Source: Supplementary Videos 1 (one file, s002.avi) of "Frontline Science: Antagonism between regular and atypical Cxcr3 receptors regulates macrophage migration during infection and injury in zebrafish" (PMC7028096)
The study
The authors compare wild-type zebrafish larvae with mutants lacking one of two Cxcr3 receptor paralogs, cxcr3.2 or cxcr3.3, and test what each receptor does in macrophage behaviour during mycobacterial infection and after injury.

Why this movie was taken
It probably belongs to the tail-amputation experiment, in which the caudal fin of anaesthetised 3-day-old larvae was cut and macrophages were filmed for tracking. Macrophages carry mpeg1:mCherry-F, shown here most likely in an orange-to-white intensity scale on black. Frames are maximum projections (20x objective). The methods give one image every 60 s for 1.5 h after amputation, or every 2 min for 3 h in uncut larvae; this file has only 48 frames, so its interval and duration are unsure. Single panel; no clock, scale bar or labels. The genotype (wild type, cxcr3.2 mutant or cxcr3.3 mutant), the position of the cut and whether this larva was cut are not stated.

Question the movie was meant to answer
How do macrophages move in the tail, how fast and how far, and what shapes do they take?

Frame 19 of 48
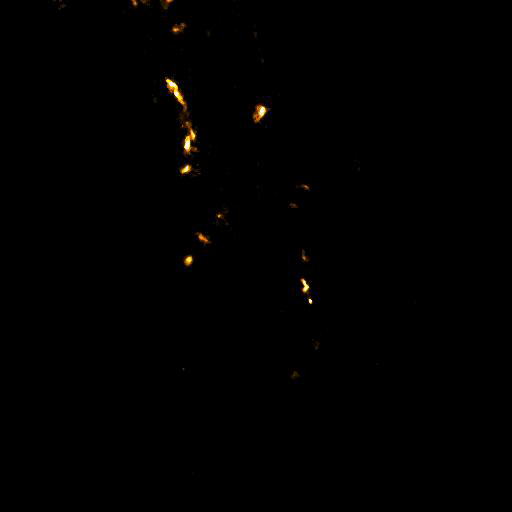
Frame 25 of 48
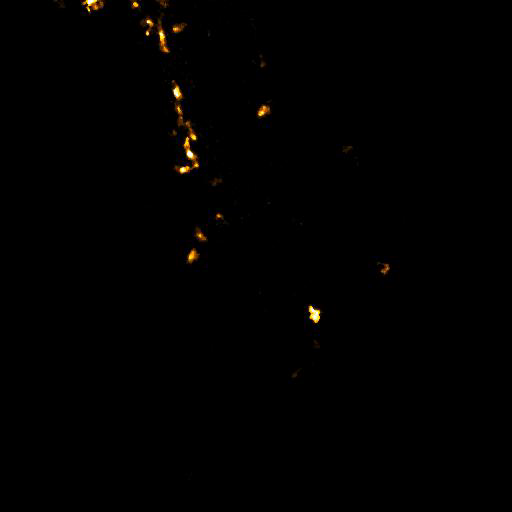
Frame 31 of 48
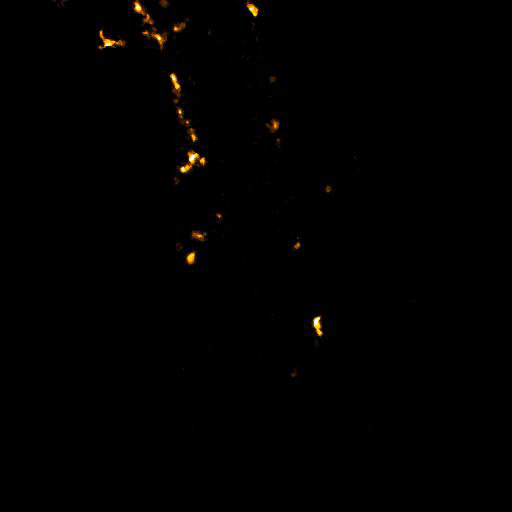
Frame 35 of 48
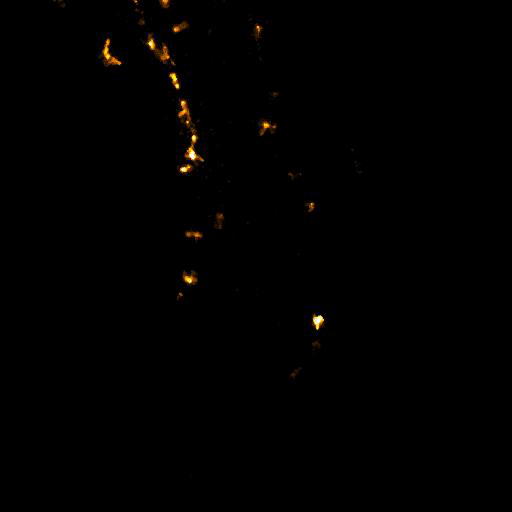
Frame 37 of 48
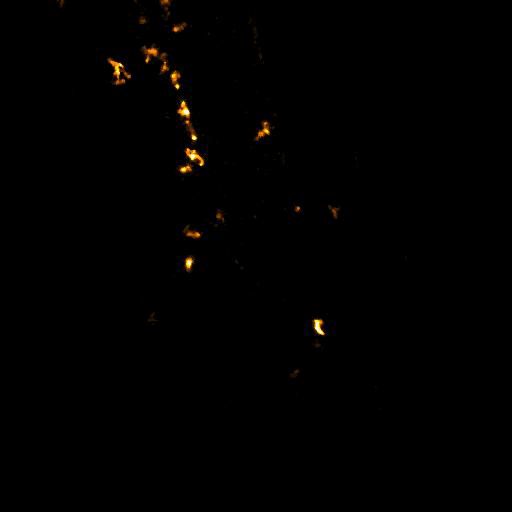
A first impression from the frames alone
Both migration bursts of the anchored solitary macrophage follow a visit by a dim rover. Seen: the cell reshapes in place until about frame 19, moves down the tail in frames 19-25, barely advances in frames 25-42, then moves again in frames 43-48. A dim rover comes down the line to its trunk side in frames 17-21, and another reaches its side by frame 43. Both bursts head away from the side the rovers came from. A rover that passes nearby in frames 27-31 triggers no comparable burst. Established: contact can repolarise migrating cells, and contact inhibition of locomotion is described in fly haemocytes. Inference: touch, rather than a distant gradient, may release an anchored macrophage. There are only two events and they are projected, so chance is possible.

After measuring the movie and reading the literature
Passing cells not shown to trigger macrophage moves
A parked immune cell in a fish tail shifted tailward twice soon after smaller cells came near, but no touch is visible, the encounter most likely to be a touch caused no such move, and parked cells in three movies did not leave more often after near passes.

What cannot be tested comes first. The claim needs proof of touch in three dimensions and a manipulation of contact; these projected, clipped movies give neither. My pooled tests are also rough and recover only one of the two events in question.

The bright solitary macrophage does move tailward twice: about 40 pixels in frames 18-27 and about 23 in frames 43-48, with a plateau between. A static spot puts whole-field drift at about 5 pixels, so both bursts are real.

Touch is visible before neither of them. Before the first, a rover stops 16 pixels short and turns sideways. Before the second, the conspicuous rover is about 65-70 pixels to the side; a fainter one comes within 24 pixels at frame 41 and is lost. An object then emerges beyond the resident, perhaps the same rover. If so, the resident moved behind it, not away from it. The supposed near miss at frames 28-31 is the best candidate for a touch, since the bright object stretches toward the rover and the two cannot be separated at frame 30. No burst followed. Against my reading, at frame 12 a rover was 28 pixels away and the resident withdrew an extension tailward. Of four approaches, two preceded a lasting burst and a third this small withdrawal.

Shifting the encounter times reproduces the match in 8-29% of cases. Across three movies, anchored cells left in 15% of near cell-frames and 20% of others (p=0.57). Counting approaches instead, 8 of 56 in 27 tracked cells were followed by departure, against 7.6 expected. One result leans the other way: 11 of 56 were followed by a tailward move, against 7.2 expected, p=0.05. It weakens to p=0.08 and 0.29 at other settings and is uncorrected. It could reflect a shared tailward cue as well as any interaction.

The paper reports speed, displacement and circularity by genotype (Fig. 7 in both image files), and its methods class low-displacement tracks as static. Encounters and pauses are absent from its text, the figures opened and the supplement. In fly haemocytes, repulsion follows lamella contact between moving cells, and was not seen against a static cell's lamella.

Seen: two bursts, near passes, no visible contact. Inferred: chance timing in a shared lane, possibly with tailward bias. The contact-release reading is not supported for this cell, and for the 27 cells counted no excess of departures was found. The genotype and the cut are unlabelled, so a wound cue is untested.

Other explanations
1. Contact release or contact inhibition of locomotion (about 6%). For: timing, f12 withdrawal, movement away from the trunk-side rover at event 1. Against: 0 of 2 visible contacts, no burst after f28-31, no excess of departures in 56 approaches. Not excluded: fine processes below the display cut-off.
2. Shared tailward cue moving both resident and rovers (about 15%). For: at event 2 an object moves tailward ahead of the resident; weak tailward excess, 11 of 56. Against: rover 1 turned sideways; excess disappears at 35 px.
3. Following or path-clearing by a passing rover (about 6%). For: object beyond the resident at f44-46. Against: one event, identity lost at f42-43.
4. Imaging artefact (about 3%). Drift is about 5 px and no splice was seen; display clipping could still distort outlines.

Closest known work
PMC4398973 (opened, passages): fly haemocytes repel after their lamellae touch; repulsion was not observed on contact with the rear of another cell or when colliding with the lamella of a static cell. Same: collisions of macrophage-like cells in vivo. Differs: real contact, both cells moving, developmental dispersal.
PMC8321020 (opened, passages): overlap-based measurement of direction change in fly macrophages, with differences only under selected conditions.
PMC7028096 (source; passages and figures): motility and shape by genotype.
PMC7917198 (not opened; abstract): zebrafish tail-wound leukocyte tracking.
What would be left as new: release of a resting zebrafish macrophage by a passing one. These data do not show it. Five searches found no such paper; a limited search.

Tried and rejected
Drift as cause of the bursts. Visible bridge between cells: mid-gap near background at f19-21, f28-29, f41, but display-clipped. Circular-shift timing: 8-29%; the weakest chance value, 8%, comes from leaving out the f28-30 encounter. Frame-level pooled tests and event-level test: no excess of departures. Planted positives: 20% extra departures found in 20 of 20 runs and power 0.86-0.99, both optimistic because planted departures were independent and the event-level calculation is idealised. Tracking is automatic, cells merge in dense areas, and other cells were not checked by eye.

